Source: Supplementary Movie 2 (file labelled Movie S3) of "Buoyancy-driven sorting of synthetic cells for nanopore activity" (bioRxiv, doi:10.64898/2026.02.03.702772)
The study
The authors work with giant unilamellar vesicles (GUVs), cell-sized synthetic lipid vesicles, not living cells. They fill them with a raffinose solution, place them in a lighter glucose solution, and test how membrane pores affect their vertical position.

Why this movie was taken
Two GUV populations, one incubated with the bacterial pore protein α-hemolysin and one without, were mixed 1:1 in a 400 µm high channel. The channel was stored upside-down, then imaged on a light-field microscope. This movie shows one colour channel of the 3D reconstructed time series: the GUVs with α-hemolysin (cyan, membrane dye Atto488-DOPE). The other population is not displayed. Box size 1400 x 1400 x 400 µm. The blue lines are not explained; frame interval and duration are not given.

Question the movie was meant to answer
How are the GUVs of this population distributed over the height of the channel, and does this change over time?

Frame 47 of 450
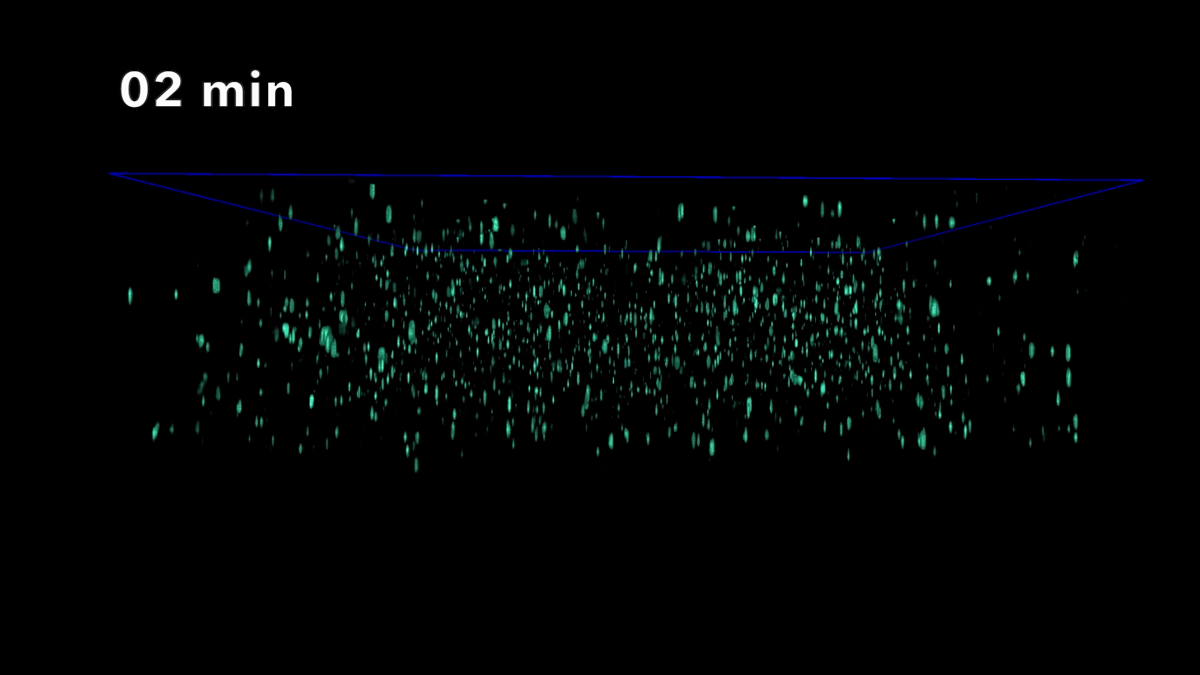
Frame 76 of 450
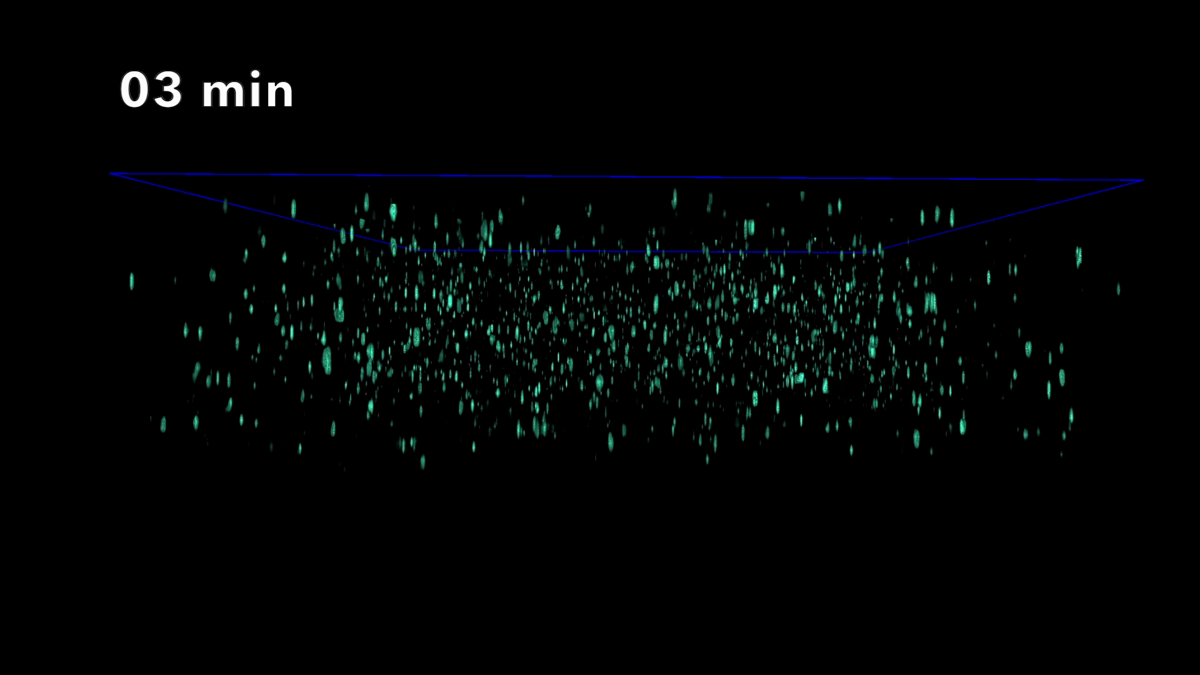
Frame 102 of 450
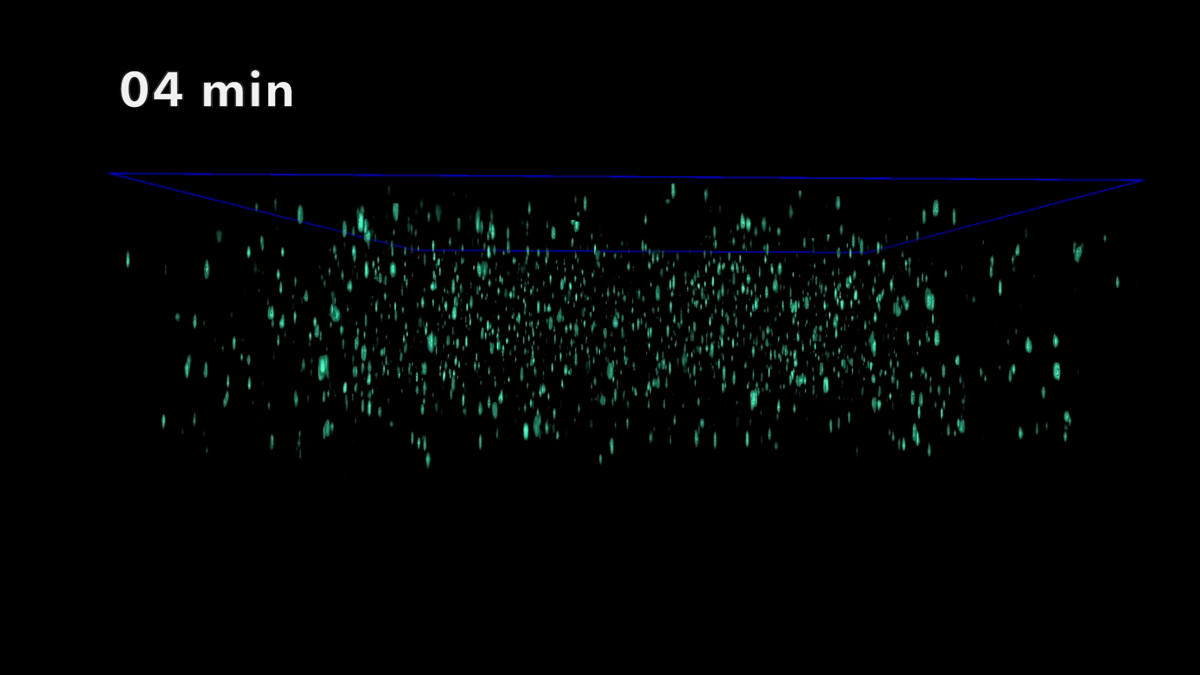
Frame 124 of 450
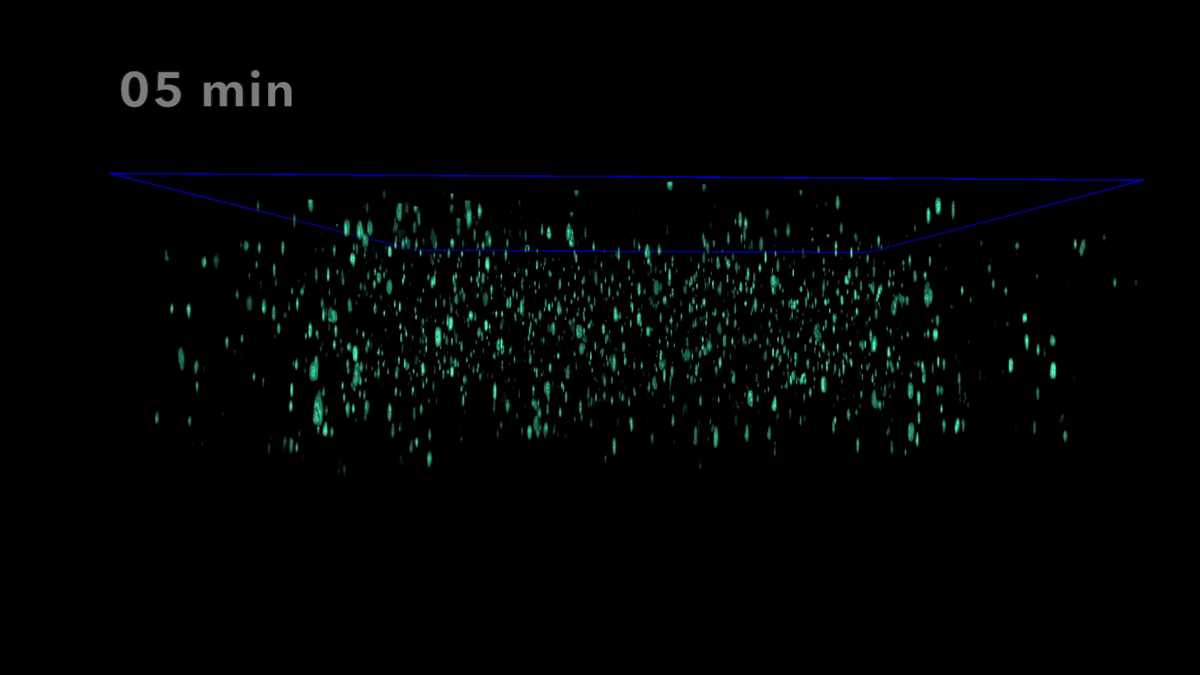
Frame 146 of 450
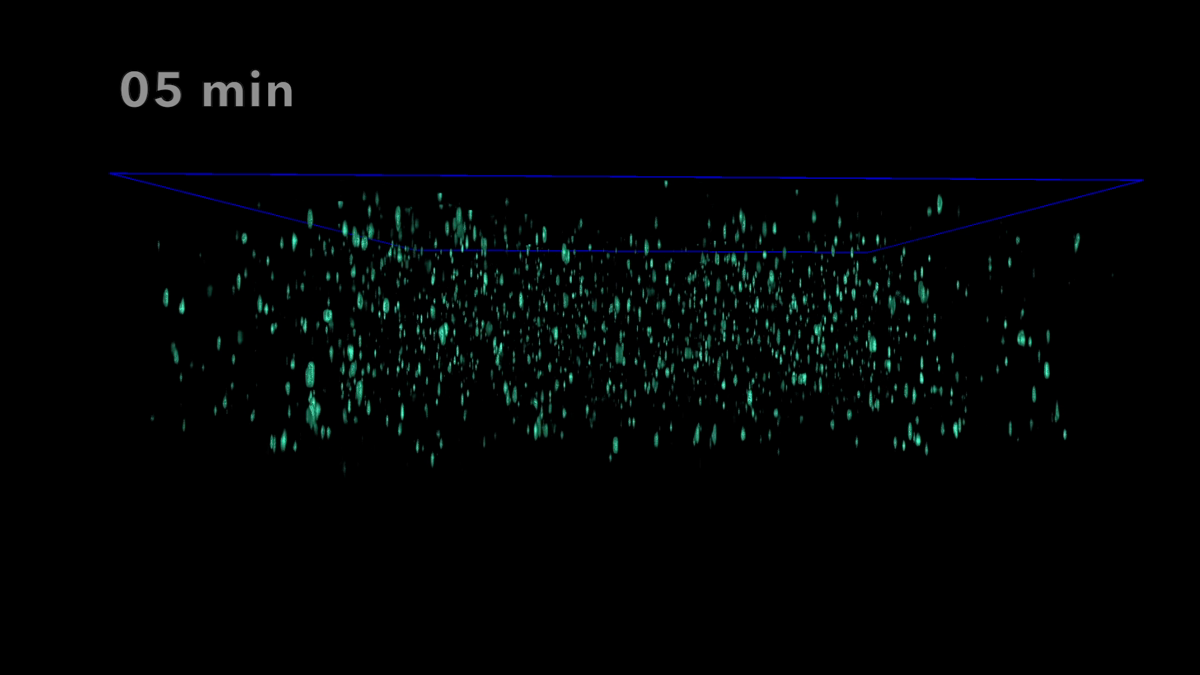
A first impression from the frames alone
One large treated vesicle sinks, reverses, then climbs steadily for most of the movie before stalling under the ceiling. Seen in frames: read by eye from the contact sheets, a large bright outline can be followed with gaps of about 13 frames or less. It slips down until about frame 103, reverses, climbs at a nearly constant rate from about frame 116 to 398, then holds level to about 437. The rise is longer than the early fall of the large sinker, at about a third of its speed. The notes treated its late position as a static test of density match and did not connect it to this long climb. It moves inward at first, then rises almost straight up. It passes from below to above mid-height, so approach to or retreat from the viewer alone cannot explain the rise. Established: a raffinose/glucose mixture osmotically balanced against glucose is not lighter than glucose, so simple sugar exchange cannot make the vesicle float. Inference: it may ride a long-lived upward plume. More speculatively, it may be truly buoyant, because it equilibrated in a lighter bath before mixing or carries a light lipid or oil inclusion. Sink-then-rise would fit density falling until flow wins. Identity in the crowd is the main uncertainty.

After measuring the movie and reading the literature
One pore-treated vesicle sinks, then climbs for minutes
A single large pore-treated vesicle can be followed sinking briefly and then climbing for about ten minutes; 3 of 152 long treated tracks, this one included, and 3 of 195 untreated ones show a similar reversal, and the movie cannot show whether liquid flow or a slight lightness lifts it.

The study asks whether vesicles with open pores lose their heavy sugar and stop sinking. The finding singles out one large pore-treated vesicle that seemed to sink, turn round and climb. It is one vesicle; its density, its depth and the flow around it were not measured and cannot be from this rendering.

The path is real. Trackers pinned at different single times agree at every time listed, and a separate linker holds one track from frame 39 to the end. It falls until about frame 100, halts, then climbs from about frame 118. The climb quickens from 0.6 to 1.0 pixels per five-second step, pauses for over a minute, then edges up again. So 'constant rate' is wrong, and a stall at the ceiling is not shown. Its route crosses the eye-level line derived from the drawn box, so depth motion alone cannot mimic the rise.

Such reversals are rare but not special to treated vesicles: 3 of 152 long treated tracks, this one included, and 3 of 195 untreated ones fall and then rise, with possible linking errors among the latter. This vesicle's rise is the largest of the six, and its net climb ranks third among 45 long treated tracks.

What lifts it? I favour flow, at about 60%. Streams of untreated vesicles fall around the site, displaced liquid must rise (established), and reversal, acceleration and pausing suit a near-neutral passenger. Speeds of close treated neighbours are correlated, but weakly. Against this, 0 of 173 untreated and only 7 of 174 treated projected neighbour segments rise as fast. Same-depth neighbours could not be selected, so a local upward current is inferred, not seen.

Slight lightness remains possible, at about 28%. Near eye level 100 of 134 treated tracks move up against 40 of 151 untreated, and the repeat preparation shows a similar contrast (12 of 25 treated tracks up, one down; 1 up and 15 down of 64 untreated), but untreated vesicles are meant to sink. Once sinkers are removed, the difference per track is not significant (p = 0.10), and size dependence is weak. A Stokes estimate asks for roughly 2-4.5 kg/m3, more than the 0.9 the described dilution allows.

The source says treated vesicles float and plots static heights; it shows no trajectories, reversals or circulation, and its model settles isolated vesicles. Searches found no closer case. The practical point is modest: height early in this assay may partly reflect flow. Original 3D volumes with tracer beads would decide.

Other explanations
TRUE SMALL BUOYANCY, about 28%; untested directly. Against, first: with one value per track, non-sinking treated vesicles rise no more than untreated ones with confidence (-0.23 vs -0.13 px/step, 109 and 50 tracks, p = 0.10); the earlier p of 0.0006 used non-independent segments. Size dependence is weak (rank correlation -0.13, p = 0.046, also segments). It first sank. Stokes estimate from about 8 px width needs about 2-4.5 kg/m3, while a 1:10 dilution of sucrose-washed vesicles into glucose (1032 and 1023 kg/m3) gives at most about 0.9 (inference, radius uncertain). For: it outruns its projected neighbours; near eye level 100 of 134 treated tracks move up against 40 of 151 untreated, although untreated ones are expected to sink; the largest size class has 33% fast risers against 16-20%, but only 12 segments; S4 shows the same contrast.
LIPID OR OIL INCLUSION, about 7%: needs bright field; no evidence either way.
IDENTITY SWAP, about 3%: argued against by agreeing trackers.
DEPTH MOTION OR RENDERING, about 2%: argued against by crossing eye level with a fixed frame.

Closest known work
Nearest opened: the source preprint (10.64898/2026.02.03.702772). Same vesicles and the same statement that permeabilised ones float; it gives static heights. Left as new: one tracked path that falls, reverses and climbs, and the count of similar reversals in both channels. PMC10883059, passages opened: theory that tiny density differences strongly affect giant vesicles and upward-buoyant ones detach; about adhesion, no transport in a settling mixture. PMC7422873, not opened, search opening only: particle plumes carrying fluid vertically, far larger scale. PMC6959392, not opened, search opening only: a heavy ball in a sheared suspension that sometimes moves up; flow beating weight, different forcing. Seven searches returned no paper tracking a pore-treated giant vesicle that reverses and climbs among settling ones.

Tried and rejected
First greedy tracker lost the vesicle before t116; replaced by a shortest-path tracker and a second linker. Co-mover search: 0-3 per window, no plume shown. Brightness against speed over the whole field is confounded by perspective. Segment-level treated/untreated difference (p 0.0006) was not confirmed per track (p 0.10). The r of 0.42 at 3-6 px is likely inflated by double detection, so larger separations are quoted. Orange signal at the vesicle is barely above control (52-55 vs 43-44; cyan 180), so no sign of a doubly labelled vesicle. Depth could not be recovered.

